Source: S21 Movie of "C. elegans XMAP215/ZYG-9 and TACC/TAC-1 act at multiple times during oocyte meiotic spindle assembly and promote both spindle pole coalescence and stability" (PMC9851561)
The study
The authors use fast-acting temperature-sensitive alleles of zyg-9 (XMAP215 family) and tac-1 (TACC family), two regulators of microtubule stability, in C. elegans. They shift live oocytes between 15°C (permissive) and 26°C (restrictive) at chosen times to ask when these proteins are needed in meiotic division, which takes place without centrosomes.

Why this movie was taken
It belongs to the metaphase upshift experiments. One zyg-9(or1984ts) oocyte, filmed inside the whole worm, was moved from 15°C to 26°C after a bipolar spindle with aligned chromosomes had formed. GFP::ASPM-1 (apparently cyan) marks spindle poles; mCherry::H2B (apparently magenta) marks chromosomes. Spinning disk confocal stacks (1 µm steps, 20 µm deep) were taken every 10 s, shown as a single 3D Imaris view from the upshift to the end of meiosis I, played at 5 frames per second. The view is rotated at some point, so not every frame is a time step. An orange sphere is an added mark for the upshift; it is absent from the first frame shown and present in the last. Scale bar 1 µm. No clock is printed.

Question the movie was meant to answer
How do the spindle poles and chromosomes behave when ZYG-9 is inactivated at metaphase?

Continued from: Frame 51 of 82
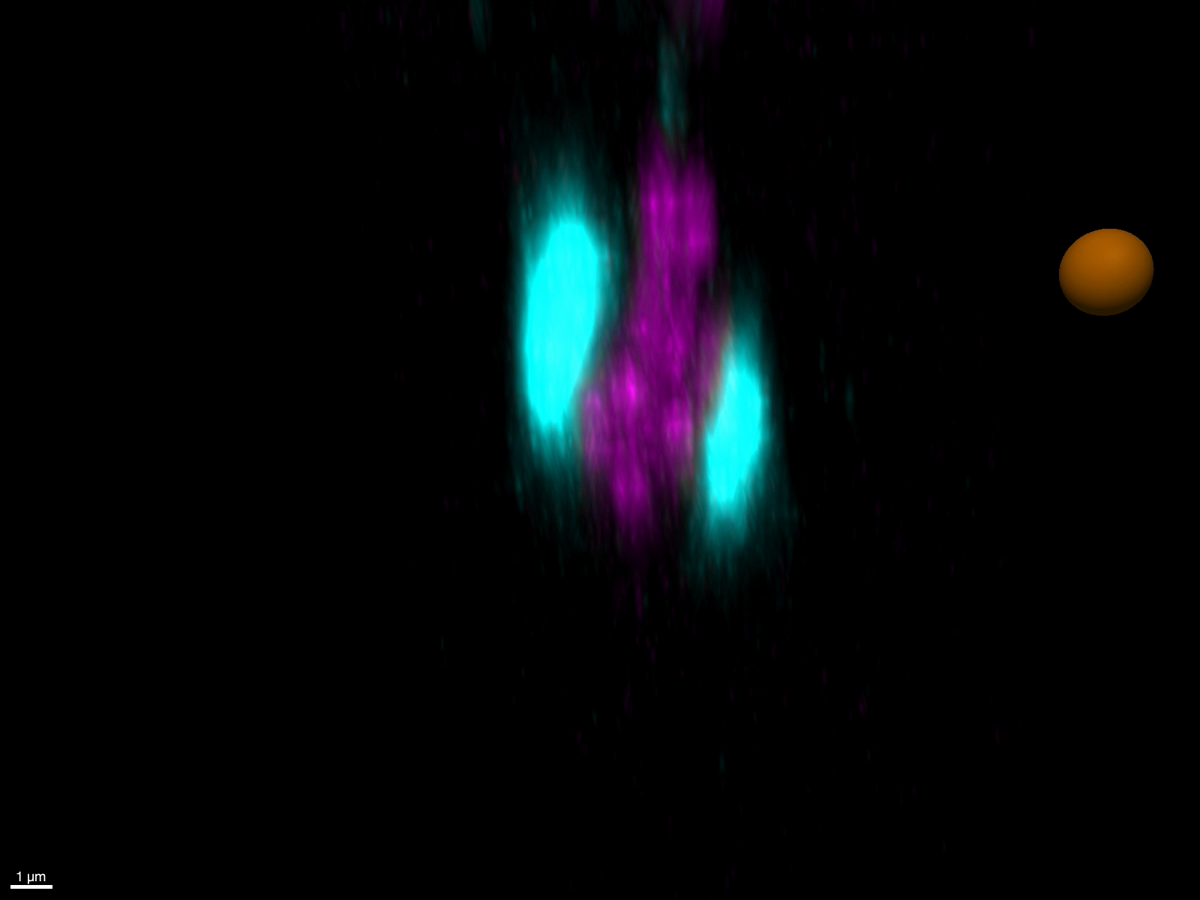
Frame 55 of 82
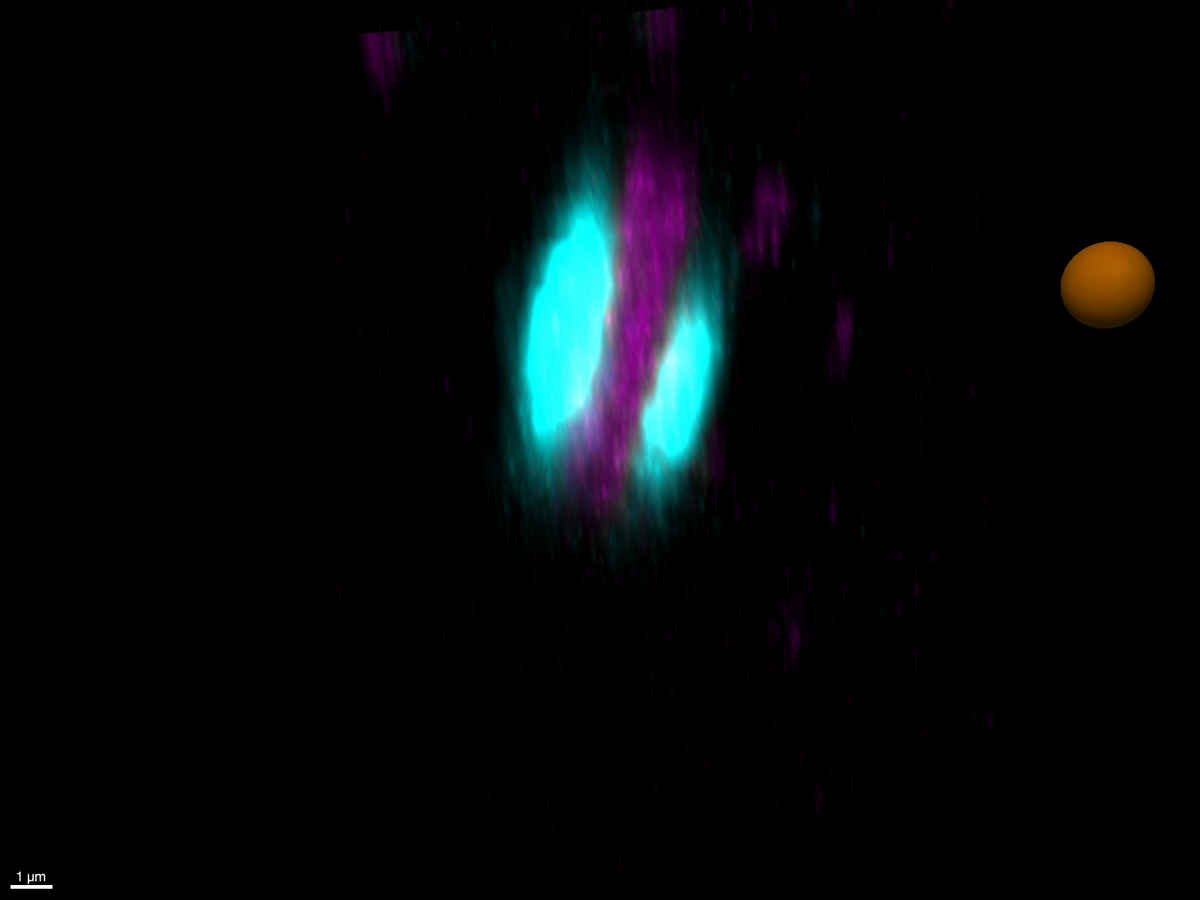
The oocyte's spindle is now contracting along its own axis, with bipolarity intact over what is probably about 40 s. The ASPM-1 poles go from about 5 to 3 µm apart. Unlike before, they also approach across the direction of depth stretch, from about 4 to 2.7 µm, with a larger first step, a pause and then a slower approach. My last note favoured rotation over contraction; that no longer accounts for this interval.

The H2B sheet narrows rather than opening into a broad face, as a plate turning toward the viewer should, although bright ASPM-1 may mask its edges. The earlier bright ridges near the poles fade into one band, so they were probably neighbouring bivalents rather than homologs parting.

Wild-type *C. elegans* oocytes also shorten the spindle until its poles nearly meet the chromosomes, just before anaphase. ZYG-9 loss has therefore apparently not blocked this step, though it could alter its rate. Both poles stay compact, without visible splaying.

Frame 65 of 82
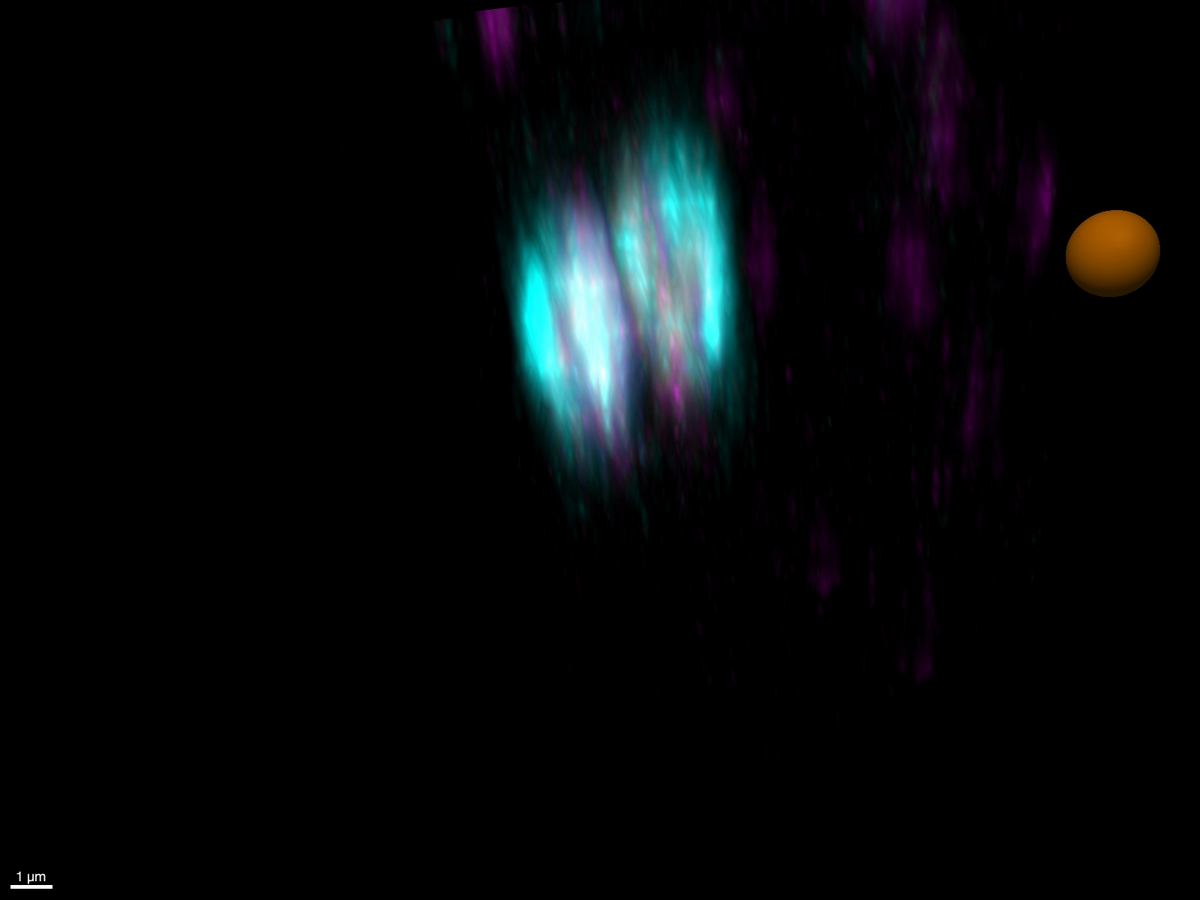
The oocyte has entered anaphase I: its single chromosome plate has divided into two sets, so homologs are apparently separating despite ZYG-9 inactivation. Over probably about 90 s, the H2B mass first stays one plate, mostly hidden where bright ASPM-1 overlaps it. It then broadens along the spindle, from about 2 to 3 µm, and a central gap first shows about 60 s in, faintly, then more clearly by the end. The thin line of chromosomes between the closely apposed poles is therefore what the overlapping ASPM-1 leaves uncovered, not a thinning plate. No lagging bivalent clearly bridges the gap.

The pole masses stay about 2.2–2.7 µm apart, while the chromosomes spread into them rather than being carried by spindle elongation. Wild-type *C. elegans* oocytes begin anaphase with miniature poles almost directly against the chromosomes [PMC5684144], so this step looks much as expected. The smaller pole first swells to nearly match its partner; both then dim and become patchy over the chromosomes. Control poles also broaden and fade during anaphase [PMC7328010], so this probably reflects normal remodelling more than late splaying. The chromosome that was off the plate earlier leaves no obvious straggler.

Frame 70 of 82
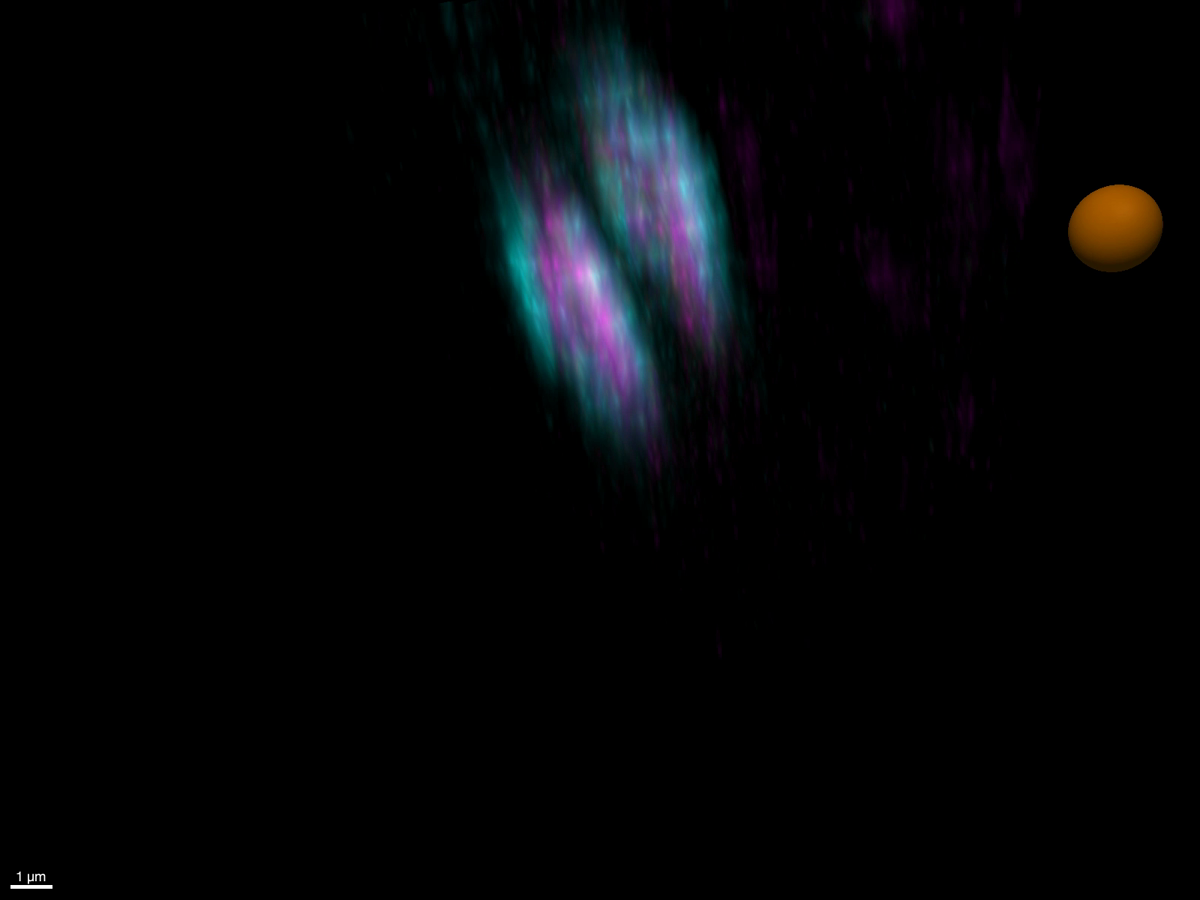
The oocyte is continuing anaphase I: two chromosome sets move a little farther apart while ASPM-1 leaves the poles around them, over probably about 50 s. The set centres go from about 2.1 to 2.6 µm apart along the spindle, and the gap becomes nearly free of H2B, without an obvious lagging chromosome. That is about the separation at which normal oocytes pass from poleward movement to separation driven by microtubules between the sets [PMC5684144].

ASPM-1 falls by almost half in total, most of it from the outer, polar sides. At first each set carries about 60% as much on its inner as on its outer side, and by the end about 80%, so the rim facing the midzone persists while the poles dissolve. Outside nuclei dim too, so depth or bleaching may contribute, but H2B in the spindle holds up better, favouring real pole disassembly. Control poles also fade at this stage [PMC7328010].

Segregation into two groups therefore still looks intact after ZYG-9 inactivation, although equal chromosome numbers can't be confirmed.

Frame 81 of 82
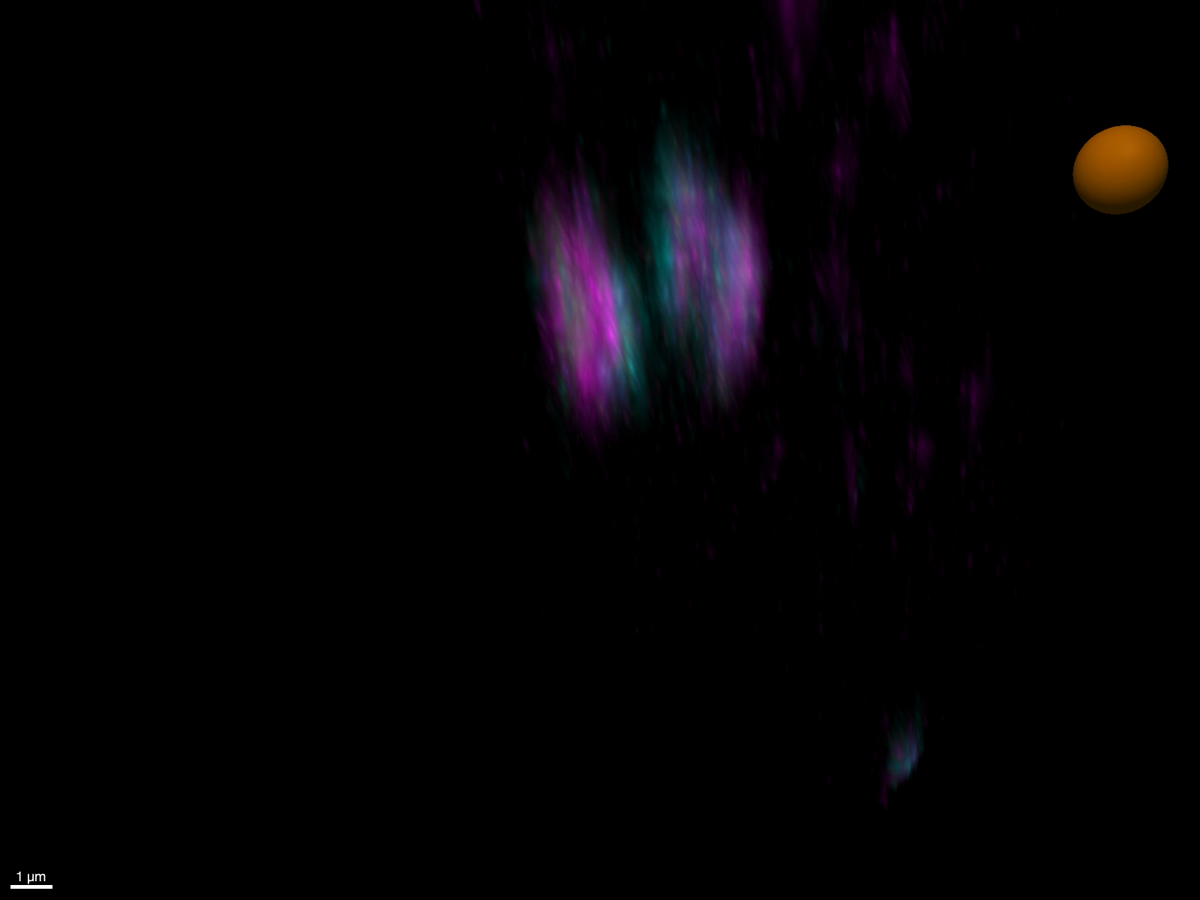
The oocyte is finishing anaphase I with two distinct chromosome sets. Over probably about 100 s, their centres go from about 2.6 to 3.1 µm apart along the spindle, with dips as the view tilts, and the gap between them ends free of H2B. This exceeds the roughly 2.5 µm at which normal oocytes switch to being pushed apart by microtubules between the sets [PMC5684144], so that second phase has probably begun, though it is modest so far. No lagging H2B body is evident.

ASPM-1 keeps fading and its balance reverses. It starts slightly stronger on each set's outer, former polar side, evens out near 30 s, and ends about 1.5 times stronger on the inner face. Both sets do this, whichever way the spindle tilts, so it isn't only a matter of view. Polar ASPM-1 may be lost first, leaving a pool on minus ends of microtubules near the chromosomes' inner faces, because ASPM-1 associates with minus ends. One set sometimes shows two H2B ridges, probably neighbouring chromosomes.

The small body with both signals comes and goes away from the spindle, probably at the stack's edge.

In this oocyte, ZYG-9 inactivation at metaphase didn't visibly prevent bipolar segregation, though equal chromosome numbers and polar body extrusion aren't shown.

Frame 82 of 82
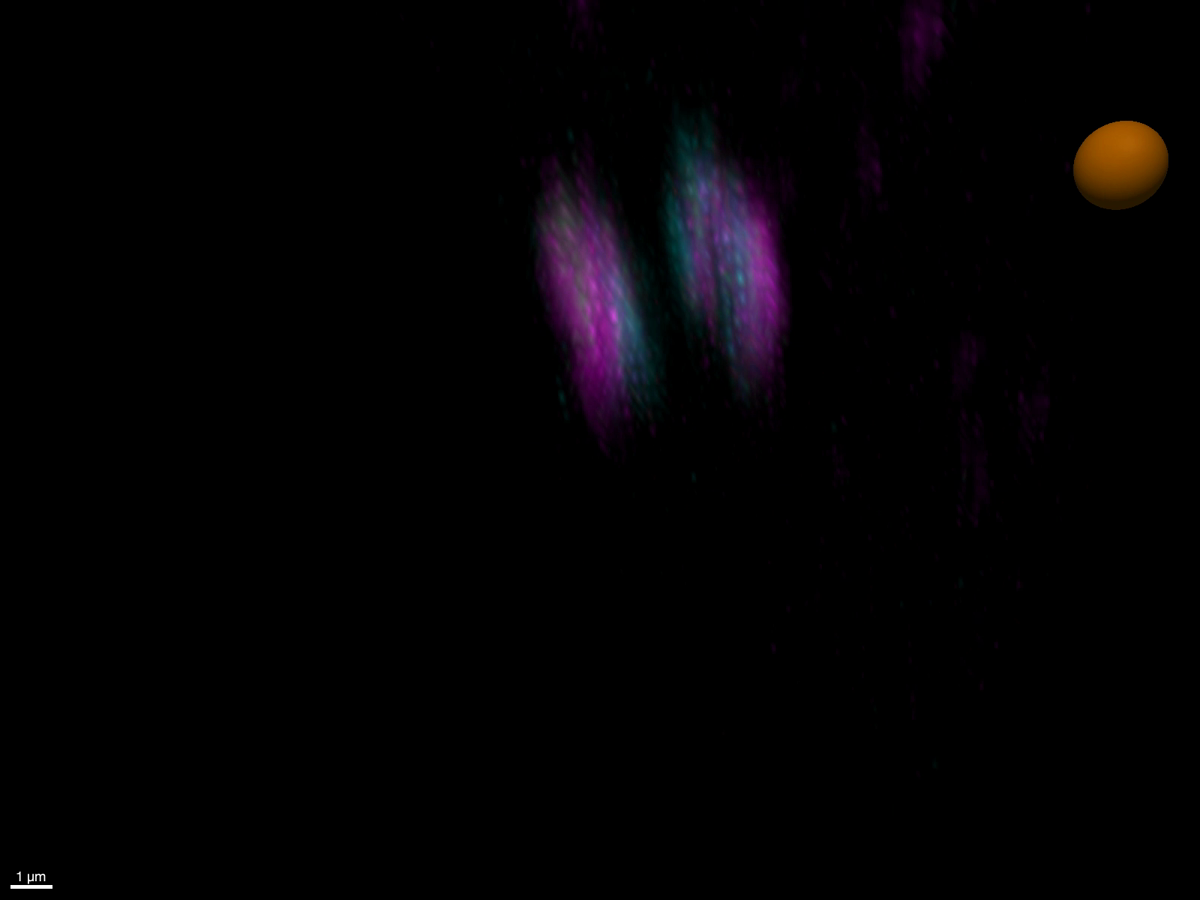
The oocyte ends the movie in late anaphase I, with little change over this last step of probably 10 s. Two H2B sets stay apart, and their centres go from about 3.2 to 3.5 µm apart in projection. That is no larger than earlier fluctuations, so it doesn't establish spindle elongation. The gap between them stays free of any obvious lagging chromosome.

ASPM-1 keeps its place on the faces toward the midzone, supporting the idea that it now marks microtubule minus ends between the sets rather than the old poles. In one set, H2B brightens along the outer edge, and a band of ASPM-1 lies between its two ridges. These are probably neighbouring chromosomes with microtubules running beside them, not a third set. The small outlying body vanishes, consistent with the stack's edge.

This oocyte therefore kept two groups through anaphase after ZYG-9 was targeted at metaphase. One oocyte can't exclude subtler roles in pole stability, and nor is complete ZYG-9 inactivation shown directly.

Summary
*C. elegans* oocytes build the meiosis I spindle without centrosomes: microtubules gather around paired homologs (bivalents), and their ends are sorted into two poles. At upshift, this oocyte had two opposed ASPM-1 poles with chromosomes level between them (frames 2–4). Within about 70 s, they were staggered, with two of probably six bivalents only about a quarter of the way from the stronger pole. Turned views of that one moment (frames 9–29) show this is unlikely to be just a tilted plate. Leaving those and three repeated frames out, times after upshift are approximate. By 2 minutes, one of the two had rejoined the group (frames 34–36); the other stayed near the stronger pole until almost 4 minutes (frame 46). From about 4 to 5.5 minutes (frames 46–55), the spindle reoriented and shortened, and that bivalent became continuous with the plate. H2B began to split at about 6.3 minutes (frame 61), consistent with cohesin cleavage. ASPM-1 then faded, first from the outer sides of the two sets. By about 9.5 minutes, the sets were about 3.5 µm apart with an empty gap.

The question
The movie answers this partly. The poles were robust in this oocyte: two persisted through metaphase, moved close to the chromosomes (frames 51–55), and supported separation into two groups. Chromosome behaviour was less normal. At least one bivalent lay off the equator for several minutes, moved in and out (frames 41–45), and joined the plate only as the spindle shortened. Control bivalents stay within about 0.5 µm of the equator without oscillating [PMC10329006]. ZYG-9 may therefore matter more here for keeping bivalents aligned than for keeping two poles, and the misalignment was apparently corrected before anaphase, with no obvious laggard (frames 65–82). Another zyg-9(or1984ts) oocyte upshifted at metaphase in this study also has a bivalent beside one pole, whereas a zyg-9(or634ts) oocyte shows a bright extra ASPM-1 focus, so outcomes vary. Acute ZYG-9 depletion in metaphase-arrested oocytes splits poles [PMC9757581]; that is not seen here, and brief loosening of the stronger pole (frames 36, 41) could be a change of view. Depth stretch, worm movement, one oocyte, no matched control and no direct proof of inactivation limit the answer. Equal chromosome numbers and polar body extrusion aren't shown.

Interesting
First, the outlying bivalent seemed to reach the plate only during spindle shortening (frames 46–53). Shortening may bring a stray bivalent within reach of the plate, or congression may simply have finished by chance then. I am moderately sure it was misaligned, less sure how it was recovered. Tracking every bivalent in the full stacks, in mutant and control oocytes, would test this.

Second, ASPM-1 went from mostly outside each chromosome set (frame 66) to mostly on the midzone faces (frames 79–82), in both sets. It may mark microtubule minus ends that remain there after the poles dissolve. I am fairly sure of the shift, less of the meaning. Imaging tubulin with ASPM-1, and comparing wild type, would help.

Third, a faint ASPM-1 patch beside the spindle brightened by frame 9, then fell away by frame 34. It could be an extra focus that was lost, or an unrelated structure leaving the imaged depth. Confidence is low. Tracking it in full stacks with labelled tubulin, across many upshifted and control oocytes, would distinguish these.

